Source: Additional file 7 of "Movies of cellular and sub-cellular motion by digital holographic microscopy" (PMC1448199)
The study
The authors build an off-axis digital holographic microscope (532 nm pulsed laser, CCD camera). From each recorded hologram they calculate amplitude and phase images, refocused numerically, and test the method on a resolution target, blood cells, fibroblasts and living microbes.

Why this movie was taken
It is the wrapped phase version of a higher magnification series of one living paramecium (species not stated); hologram, amplitude and unwrapped phase versions are separate files. The cell is unstained and slowed with methylcellulose to keep it in the field. Single panel, no labels. Grey level is optical phase, which depends on thickness and refractive index, shown modulo 2π (one 532 nm wavelength of optical path). Abrupt black-to-white jumps can therefore be phase wraps rather than real edges. Field 80 × 80 µm, 452 × 452 pixels (about 0.18 µm per pixel). Laser and camera were triggered at 20 Hz, but the frame interval of this movie is not stated; about 38 of its 78 frames are distinct. No clock or scale bar.

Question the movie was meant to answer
What movements or changes inside and around a living, unstained paramecium can be followed over time in holographic phase images?

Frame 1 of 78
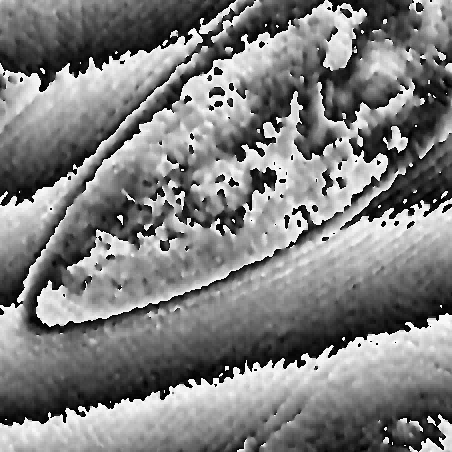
A single living paramecium lies here, a ciliate that swims, feeds and balances its water within one cell. A stiff pellicle, over a cortex normally packed with trichocysts, holds its shape, and thousands of cilia row it through water. Inside, cytoplasmic streaming (cyclosis) carries food vacuoles away from the oral groove, while contractile vacuoles, normally two and star-shaped [PMC10143506], collect osmotic water and expel it through fixed pores. Methylcellulose loads the cilia and slows swimming, so the movie can test which of these movements show up without stain, through differences in thickness and refractive index alone.

At this moment the cell keeps a smooth, intact, tapered outline, with one pole in view and the other beyond the field; whether the visible pole is anterior or posterior is not yet clear. Grey level falls inward from both flanks as the cell thickens, so brighter places inside delay light less. By that reading, a rounded body about 9–10 µm across at mid-cell, some 40 µm from the visible pole, is more watery than the cytoplasm around it and could be a full contractile vacuole. Toward the far end, a bright-cored rounded region with finger-like extensions beside it could be a second vacuole with radial canals, or part of the oral apparatus. Only filling or emptying in place would identify either. Individual cilia are not resolved, and one frame cannot show beating, streaming or swimming.

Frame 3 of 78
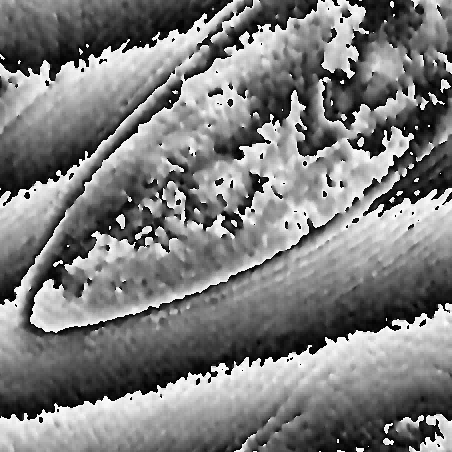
The paramecium is essentially holding station, with no measurable swimming, turning or bending over this short step. The finger-like extensions and the rounded region near the far end keep their places and size, and the notch on the lower flank barely moves. The slight outward shift of the border at the visible pole is not growth or advance, because the wrap lines in the empty medium shift too, as expected from a small phase offset across the whole field.

Staying put does not mean the cilia are idle: methylcellulose resists their stroke, and beating could continue without carrying the cell forward. The fine texture beside both flanks differs between the frames, and the band along the upper flank looks more beaded. Moving cilia or stirred medium could do this, but so could phase noise. Small patches in the cytoplasm also change without a shared direction, so streaming is not shown, and the rounded region shows no filling or emptying.

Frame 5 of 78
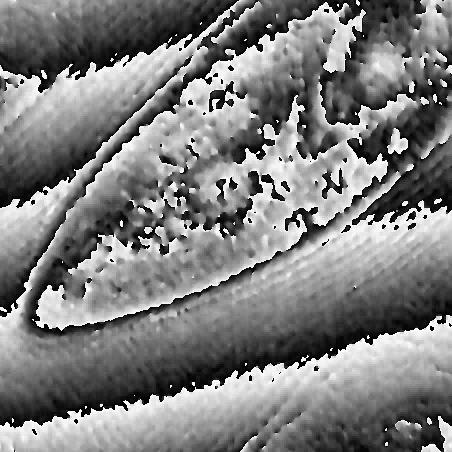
The paramecium still holds station: its outline, the notch on the lower flank, the finger-like extensions and the rounded region all stay in place, so any ciliary beating is producing no net swimming, turning or bending.

The border at the visible pole has now moved inward, reversing the earlier shift, and the wrap lines in the empty medium move with it. This supports a whole-field phase offset rather than the cell shrinking or retracting.

The notch looks deeper and has a hooked outline, but the same offset would widen any spot already close to a wrap. Its fixed position does suggest a real local dip in optical path, perhaps a pellicle indentation or a watery compartment under the cortex. Contractile vacuole discharge is not shown. Elsewhere, the cytoplasmic patches merge and split without a common direction, so streaming remains unproven, and the rounded region neither clearly fills nor empties.

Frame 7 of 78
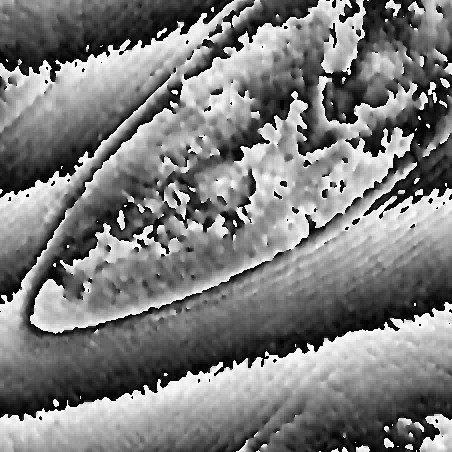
The paramecium still neither swims, turns nor bends: its flanks, the finger-like extensions and the rounded region keep their positions, so any ciliary work against the methylcellulose produces no net movement.

The notch on the lower flank stays put but loses its hooked inner outline and is now a narrow cleft. The pole border moves outward again together with the wrap lines in the medium, so the phase offset explains the earlier apparent deepening better than a compartment filling and emptying. The cleft itself probably marks a lasting cortical feature.

Near mid-cell, a rounded body about 9 µm across holds its position and almost all of its size while the wrap specks inside it vanish with the offset. It is brighter than the cytoplasm around it, so light passing through it is delayed less, by nearly 0.2 µm of optical path at its middle. That suits a sphere of watery fluid in protein-rich cytoplasm, so it is more likely a full contractile vacuole than a packed food vacuole, although nothing has yet been expelled. The surrounding cytoplasmic patches still change without a common direction, and the far rounded region shows no clear filling or emptying.

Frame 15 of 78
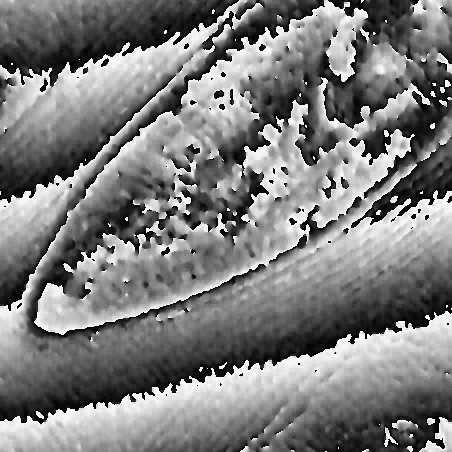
The paramecium appears to be emptying a vacuole at mid-cell, the clearest physiological event so far. The rounded, watery body there shrinks inward toward its own middle, from about 9 µm across to less than 4 µm in four image steps, while its difference in optical path from the surrounding cytoplasm falls by about half at the centre. Mottled cytoplasm closes in over the space it leaves. The phase offset cannot explain this, because the change remains after the medium's shift is allowed for and no other part of the cell changes comparably. A vacuole drifting out of focus, or inclusions streaming over it, would not be expected to make it contract evenly about a fixed centre.

Discharge of a contractile vacuole is therefore the likeliest cause: its membrane opens at a fixed pore, and the cell's internal pressure probably pushes the collected water out. The pore and the expelled fluid are not visible, so this remains an inference from shrinkage. If images were taken at the 20 Hz trigger rate, the shrinkage seen here took about 0.2 s, but the interval is not stated.

The pellicle keeps its shape, so the loss of fluid does not visibly deform the cell. The lower-flank cleft gains and loses its hook with the offset, and the rounded region and finger-like extensions at the far end show no sustained filling or emptying.

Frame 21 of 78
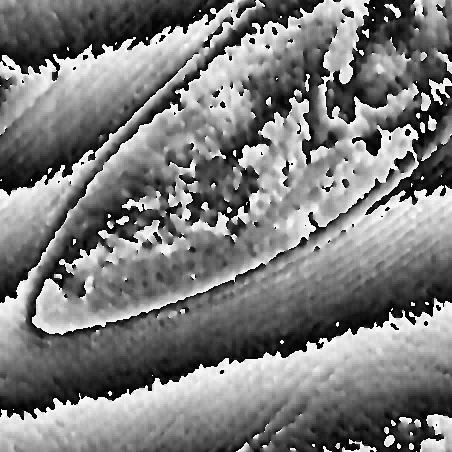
The paramecium finishes emptying the mid-cell vacuole: the last remnant, under 4 µm across, shrinks away by about frame 19, leaving the site matching the mottled cytoplasm around it. The shrinkage ends in complete disappearance without the body sliding to a new position, which supports contractile vacuole discharge. A watery body has not begun to reappear there by the end of the interval, and no radial canals can be picked out around the site.

Elsewhere the cytoplasm shows no transport I can follow, and part of it is clearly holding still. A small cluster of inclusions between the finger-like extensions and the lower flank keeps its place and spacing while the patches around it merge and split. In *Paramecium* generally, cyclosis moves the inner endoplasm past a stiffer cortical layer, so these inclusions may be anchored near the cortex, or streaming here may be too slow to see.

The rounded region at the far end keeps its size and brighter core, and the bridge beside it breaks and rejoins, with no sustained filling or emptying.

The cell still does not swim or bend. The joined bands along the far lower flank appear as the medium's wrap lines shift, so cortical remodelling is not shown.

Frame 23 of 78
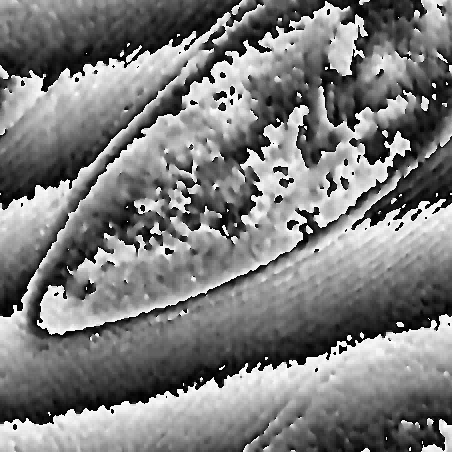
The paramecium keeps its position and shape, so any ciliary beating still produces no net swimming, turning or bending. The lower-flank cleft has spread into a branched, hooked shape at the same site, but the medium's wrap lines shift too and the border at the pole steps inward. The phase offset therefore explains the branching better than a pore opening or trichocyst discharge, and no ejected material appears outside the pellicle.

Two groups of small inclusions, one near the upper flank and the other between the finger-like extensions and the cleft, roughly keep their places. Their stillness fits organelles held in the cortex or slow-moving cytoplasm, although their depth is unknown. Mid-cell patches rearrange without a common direction, so cyclosis remains unproven.

The rounded region keeps its brighter core while the bridge beside it thins and breaks. Because wraps shift across the cell, this does not show a contractile vacuole emptying.

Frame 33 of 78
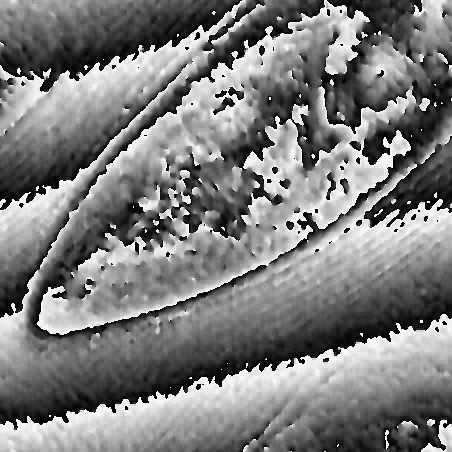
The paramecium still holds its position and shape, but neighbouring parts of its cytoplasm now seem to differ in steadiness. A pair of small inclusions between the finger-like extensions and the lower flank stays in place, while specks nearer mid-cell merge, separate and reshape, ending as distinct dots. This narrows my earlier reading of still inclusions there: only part of the area is steady. Mobile endoplasm beside anchored organelles could explain it, but so could small phase changes near a wrap, and nothing travels along a path that would show cyclosis.

The rounded region keeps its size and brighter core. Grey level darkens inward across both flanks as the cell thickens, so the core probably marks a shorter optical path, as expected of a watery vacuole or of a thinner site such as the oral cavity. That makes a contractile vacuole more plausible, but it shows no sustained filling or emptying. The lower-flank cleft again fluctuates without lasting change.

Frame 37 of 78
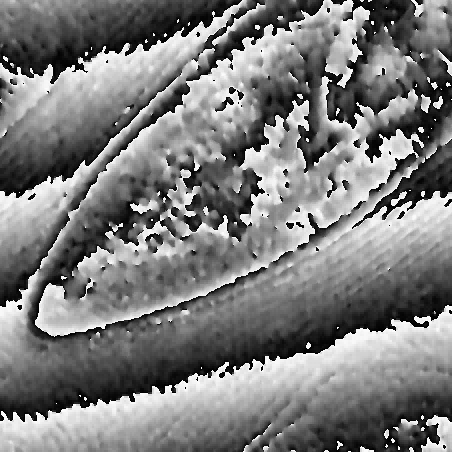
The paramecium shows no new movement: its pellicle holds shape and place, so ciliary beating, if present, still gives no net swimming or bending. The finger-like extensions and the pair of inclusions near the lower flank also stay put.

Much of the internal change now looks like the whole-field phase offset. As the wrap lines shift in the empty medium, dark specks shrink or vanish near the upper flank and toward mid-cell, and the lower-flank cleft narrows and separates from its side branches. This weakens my earlier suggestion that the changing mid-cell dots mark mobile endoplasm. More mottled cytoplasm nearby rearranges too, but no inclusion traces a path, so cyclosis remains unproven.

The rounded region's core loses its dark centre and looks less bright, as the same offset would produce. It keeps its position, so a watery vacuole remains possible, but neither filling nor discharge is shown. Fine texture still varies outside the lower flank, without resolvable cilia or strokes.

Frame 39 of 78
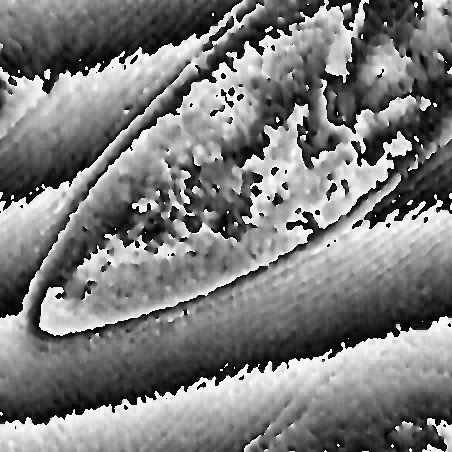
The paramecium still holds its station and shape, and many of its inclusions are probably staying put as well. The medium's wrap lines have swung back, and dark specks reappear close to where they were lost near the upper flank and between mid-cell and the finger-like extensions. Recovery in the same places fits organelles that keep their position and optical path while the phase offset hides or reveals them. That further weakens my earlier mobile-endoplasm reading, although slow cyclosis or flow at another depth remains possible. The densest mid-cell mottling still rearranges without a traceable path.

The pair of inclusions near the lower flank enlarges in place, and the cleft rejoins its side branch, both as the offset predicts; neither swelling nor pore opening is shown. Likewise, the band beside the far lower flank now ends bluntly where wraps shift, so it need not be a cortical change or a cilium. The rounded region keeps its place and bright core, without clear filling or emptying.

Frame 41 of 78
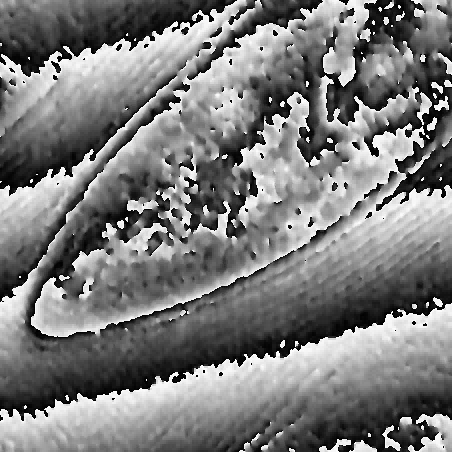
The paramecium still holds its shape and position, so any ciliary work against the methylcellulose is again producing no net swimming or bending. The pole border moves outward together with the medium's wrap lines, so the cell has not advanced.

The lower-flank cleft closes into an almost continuous border, leaving only small dots inside the cell. This fits a shallow dip in optical path carried past the wrap threshold, not a cortical pore sealing, and my earlier "lasting cortical feature" was too strong. The inclusion pair nearby shrinks in place, and the specks near the upper flank vanish again, supporting stationary material that the offset hides and reveals. Mid-cell mottling changes without a traceable path, so cyclosis remains unproven.

The rounded region keeps its brighter core while its surroundings break into specks, without clear filling or discharge. Outside the lower flank, fine rows stand out more strongly. Because they run roughly parallel to the pellicle, well into the medium, they are probably diffraction fringes, although beating cilia could disturb them.

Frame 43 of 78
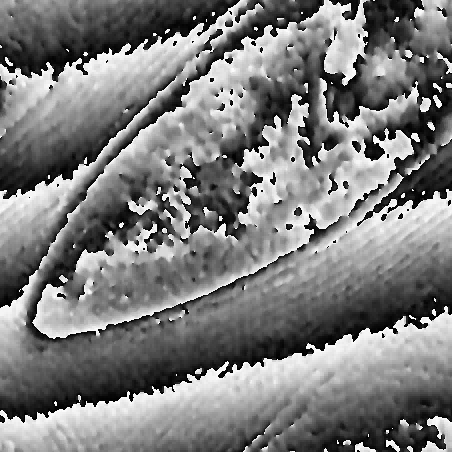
The paramecium still holds its place and shape, and the cleft on its lower flank reopens exactly where it closed, absorbing one of the small dots left inside. The medium's wrap lines have swung back and the pole border steps inward, so the offset uncovers a standing dip in optical path; no pore has opened. I discounted a lasting feature too strongly last time: the dip persists, but whether it is in the cortex or the cytoplasm beneath is unknown.

The inclusions beside it also stay put. The pair enlarges in place, two dots by the cleft keep their spacing, and a faint rounded body about 3–4 µm across stays just inside the border. Specks near the upper flank reappear too. Material here is probably anchored or barely streaming, while mid-cell mottling still gives no traceable path.

Outside the lower flank, the distant rows keep their positions, favouring fixed fringes over cilia. Patches within a few micrometres of the pellicle do change, where cilia would reach, but no stroke is resolved. The rounded region shows no filling or emptying.

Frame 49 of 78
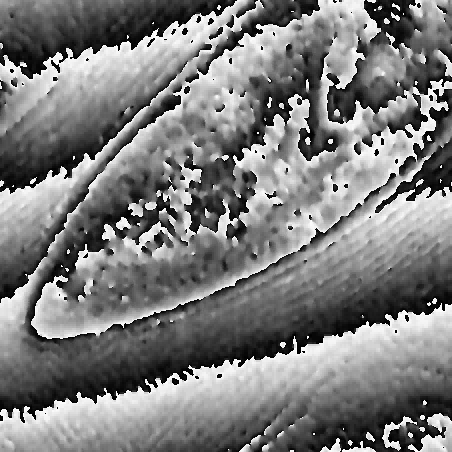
The paramecium still holds its place and shape, so ciliary beating, if present, gives no net swimming or bending. For most of the interval the lower-flank cleft stays open, then it narrows to a small notch as the medium's wrap lines shift. Nearby, the inclusion pair briefly enlarges and then shrinks to two dots, and the faint rounded body beside it stays put. Specks near the upper flank largely fade. This fits anchored or slowly streaming material seen through the phase offset, without pore closure or vacuole shrinkage.

Toward the far lower flank, dark gaps give way to continuous bright cytoplasm, while bright dots appear within dark cytoplasm nearby. One small drop in phase would cause both, so neither shows arriving material. Mid-cell patches break into separate islands, but none traces a path of cyclosis.

The rounded region keeps its size and brighter core, and the compartment beside it keeps its place as its bright border joins up. Neither shows sustained filling or discharge.

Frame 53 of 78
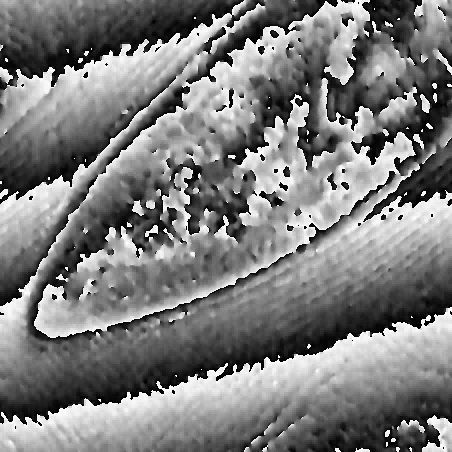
The paramecium still holds its place and shape, with no net swimming or bending. The far lower-flank cytoplasm confirms that no material had arrived there: its continuous bright band persists at first, then breaks into islands as dark gaps reopen. The bright dots in the dark cytoplasm near the finger-like extensions largely vanish by the end. One phase shift opposite to the last would do both, and the medium's wrap lines and the pole border shift in that same late step.

Beside the lower flank, the cleft widens again at its old site, the inclusion pair grows into irregular patches in place, and dark specks return near the upper flank. This again favours anchored or barely streaming material over pore opening or vacuole swelling. Mid-cell, a small curled outline about 3–4 µm across appears in the mottling, perhaps a vacuole edge, but it has no path to show cyclosis.

The rounded region keeps its size and bright core. The bright link from the extension beside it breaks, as it has before, so contractile vacuole discharge is not shown.

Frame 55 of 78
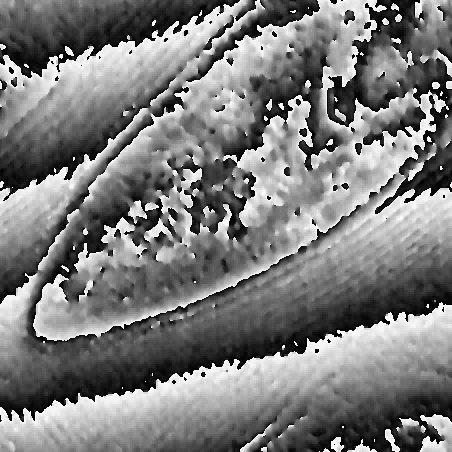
The paramecium still holds its place and shape, so any ciliary beating gives no net swimming or bending. Its border at the visible pole moves slightly outward while the medium's wrap lines shift, again pointing to the phase offset rather than an advance.

Beside the lower flank, the cleft thins to a narrow notch and the inclusion pair shrinks to two compact dots, both at their old sites. The faint rounded body just inside the border keeps its place and size, about 3 µm, supporting a real organelle that is anchored or barely moving. At mid-cell, the small curled outline breaks into irregular patches, which weakens my suggestion of a vacuole edge; still no path shows cyclosis.

Between the finger-like extension and the rounded region, an angular dark pocket gains a sharp outline. It lies in a compartment already present, so a wrap contour is likelier than a vacuole forming. The rounded region keeps its size and brighter core, without clear filling or discharge.

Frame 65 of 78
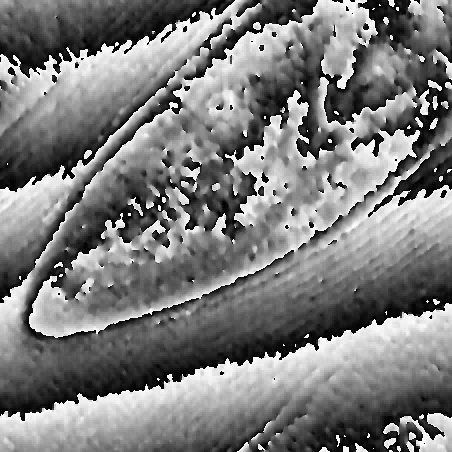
The paramecium shifts sideways slightly, but not under power of its own that this movie can show. Over the interval the cell moves by about half a micrometre toward its upper flank, mostly in one step between frames 61 and 63, so the lower border moves inward and the upper border outward while the medium's wrap lines change little. Marks in the field well away from the cell move the same way at the same time, by about two-thirds as much. Most of the shift therefore belongs to the whole specimen or image, and only a few tenths of a micrometre could be the cell's own. Along its length the cell advances by only about 0.1 µm, so swimming is not shown. The inclusion pair and the specks near the upper flank keep their places within the cell.

The angular pocket loses its outline and merges with the darker cytoplasm beside the rounded region, supporting the wrap-contour reading over a vacuole. The rounded region's core keeps its contrast with its surroundings while appearing closer to the upper flank, as the shift would make it, so discharge there is not shown. The cleft closes to dots again, and mid-cell mottling still reveals no cyclosis.

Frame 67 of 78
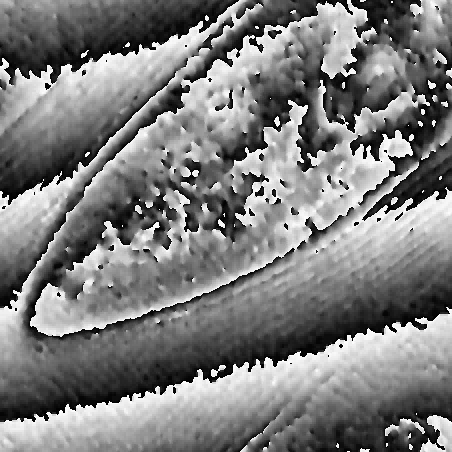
The paramecium shows no further displacement, so the small sideways shift has stopped and does not lead into swimming. Its visible pole steps slightly back inward while the medium's wrap lines shift clearly, as the phase offset predicts.

The lower-flank cleft reopens at its usual site by joining a dot left just inside the border, again fitting a standing dip in optical path rather than a pore or trichocyst discharge. No ejected material appears outside the pellicle. Dark curves also return near the upper flank, and the far lower-flank cytoplasm separates into an island as a dark gap widens, both expected if stationary material crosses the wrap threshold.

At mid-cell, dark patches fragment and two small, bright dots stand out, but neither can be followed as a moving inclusion, so cyclosis remains unproven. The rounded region at the far end keeps its bright core and does not darken further, giving no support to contractile vacuole discharge there.

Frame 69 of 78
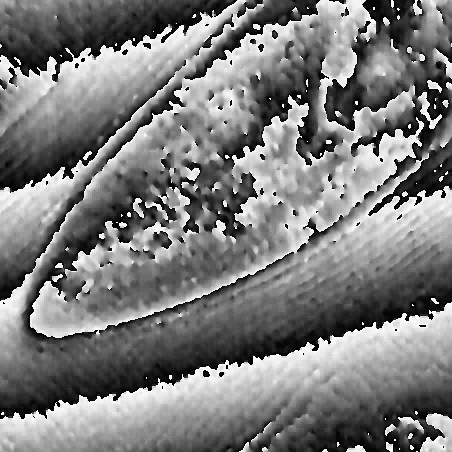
The paramecium still holds its place and shape, with no net swimming or bending. Its border near the visible pole moves very slightly outward as the medium's wrap lines shift back, so the phase offset again explains the step better than an advance.

Much of the cytoplasm responds as stationary material should. The far lower-flank island rejoins the main bright band, while dark specks between mid-cell and the lower flank shrink and the curves near the upper flank disappear. At mid-cell, the two bright dots fuse into one patch on the same spot. That suggests an inclusion, or a local peak in optical path, staying put, rather than vacuoles fusing. The surrounding mottling breaks up differently but gives no path that would show cyclosis.

The lower-flank cleft stays open with a slimmer, forked inner end, without ejected material. The bright link above the finger-like extension rejoins, as it has before, and the rounded region keeps its core, so contractile vacuole filling or discharge is still not shown.

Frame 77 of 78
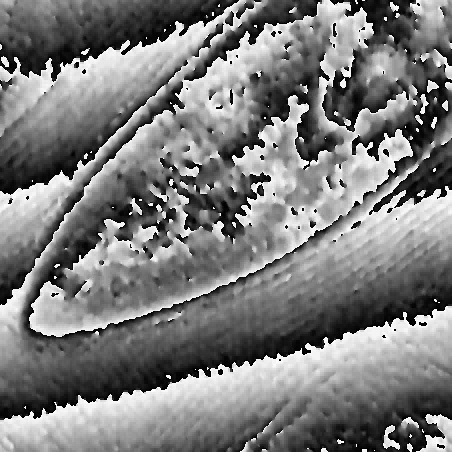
The paramecium keeps its shape and does not swim, and the mid-cell site where the watery body disappeared stays level with the surrounding cytoplasm. A contractile vacuole there would be expected to refill from its canals, but no rise above the ordinary fluctuation of the cytoplasm appears by the end, so refilling is not shown. The recording may simply stop too early.

The lower border and the rounded region's bright core shift toward the upper flank, reverse and return, a to-and-fro of about 0.2–0.4 µm for the cell as a whole. Marks well away from the cell follow the same sideways movement with smaller amplitude, so jitter of the specimen or image explains most of it, and rocking by cilia is not established.

The cleft closes, reopens and closes again to dots, while the nearby inclusion pair enlarges in place. Earlier these usually widened and narrowed together, so a uniform phase offset does not explain everything here; small movement or local cytoplasmic change could contribute. Pore closure is not shown. Dark curves return near the upper flank at their old site, again suggesting anchored material. Mid-cell mottling still gives no path for cyclosis, and no ciliary stroke is resolved.

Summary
A paramecium swims with cilia, moves food vacuoles by cytoplasmic streaming and expels osmotic water through contractile vacuoles, all within a stiff pellicle. Here, thickness and refractive index alone give contrast. The real-time interval is unknown, so times are frames. Across all 78, the cell keeps its tapered shape and does not swim; methylcellulose probably loads its cilia.

The main event is at mid-cell. A rounded, watery body about 9–10 µm across holds its size until about frame 7, then shrinks toward its own middle and is gone by about frame 19. It does not return. This is probably a contractile vacuole discharging. No other part of the cell changes comparably.

The cell shifts sideways by a little over 1 µm by frame 59 and partly returns by frame 77, but marks away from the cell follow with about two-thirds of the amplitude, so most of this is movement of the specimen or image. The lower-flank cleft opens and closes repeatedly, mostly with a whole-field phase offset. The bright-cored rounded region and finger-like extensions at the far end persist without filling or emptying.

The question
The movie answers partly. It follows cell shape, position and persistent internal structures, and it captures one change in a living organelle: the shrinkage and loss of a watery vacuole, seen through its difference in optical path of nearly 0.2 µm. If images came at the 20 Hz trigger rate, the shrinkage took roughly half a second, but the interval is not stated.

It does not resolve the vacuole's pore, the expelled fluid, refilling, ciliary strokes or trichocyst release. Mid-cell texture rearranges more than the cytoplasm along the lower flank, but without a common direction, so cyclosis is not shown. Many other apparent openings, fusions and losses recur as the medium's wraps shift, especially in frames 37–55. Failure to see these processes does not mean they stopped.

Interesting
1. The mid-cell body shrinks evenly about a fixed centre and vanishes (frames 7–19). *Paramecium* normally has two star-shaped contractile vacuoles [PMC10143506], and a watery sphere collapsing in place fits one of them. My confidence is fairly high for emptying, moderate for a contractile vacuole, because pore, canals and refilling are unseen. A longer timed recording showing repeated cycles, faster in dilute medium, with a contractile vacuole membrane marker, would test it.

2. The bright-cored region beside the finger-like extensions keeps its contrast throughout. It could be the second contractile vacuole between discharges, or part of the oral apparatus. My confidence is low. The same timed recording would distinguish these.

3. No directed streaming appears while a vacuole empties. In *P. bursaria*, coverslip pressure stopped streaming while the contractile vacuole kept working [PMC2131778], so the two can be separated; whether confinement or methylcellulose did so here is a guess, and a short recording could also hide slow streaming. Free and confined cells, recorded for longer, would test this.

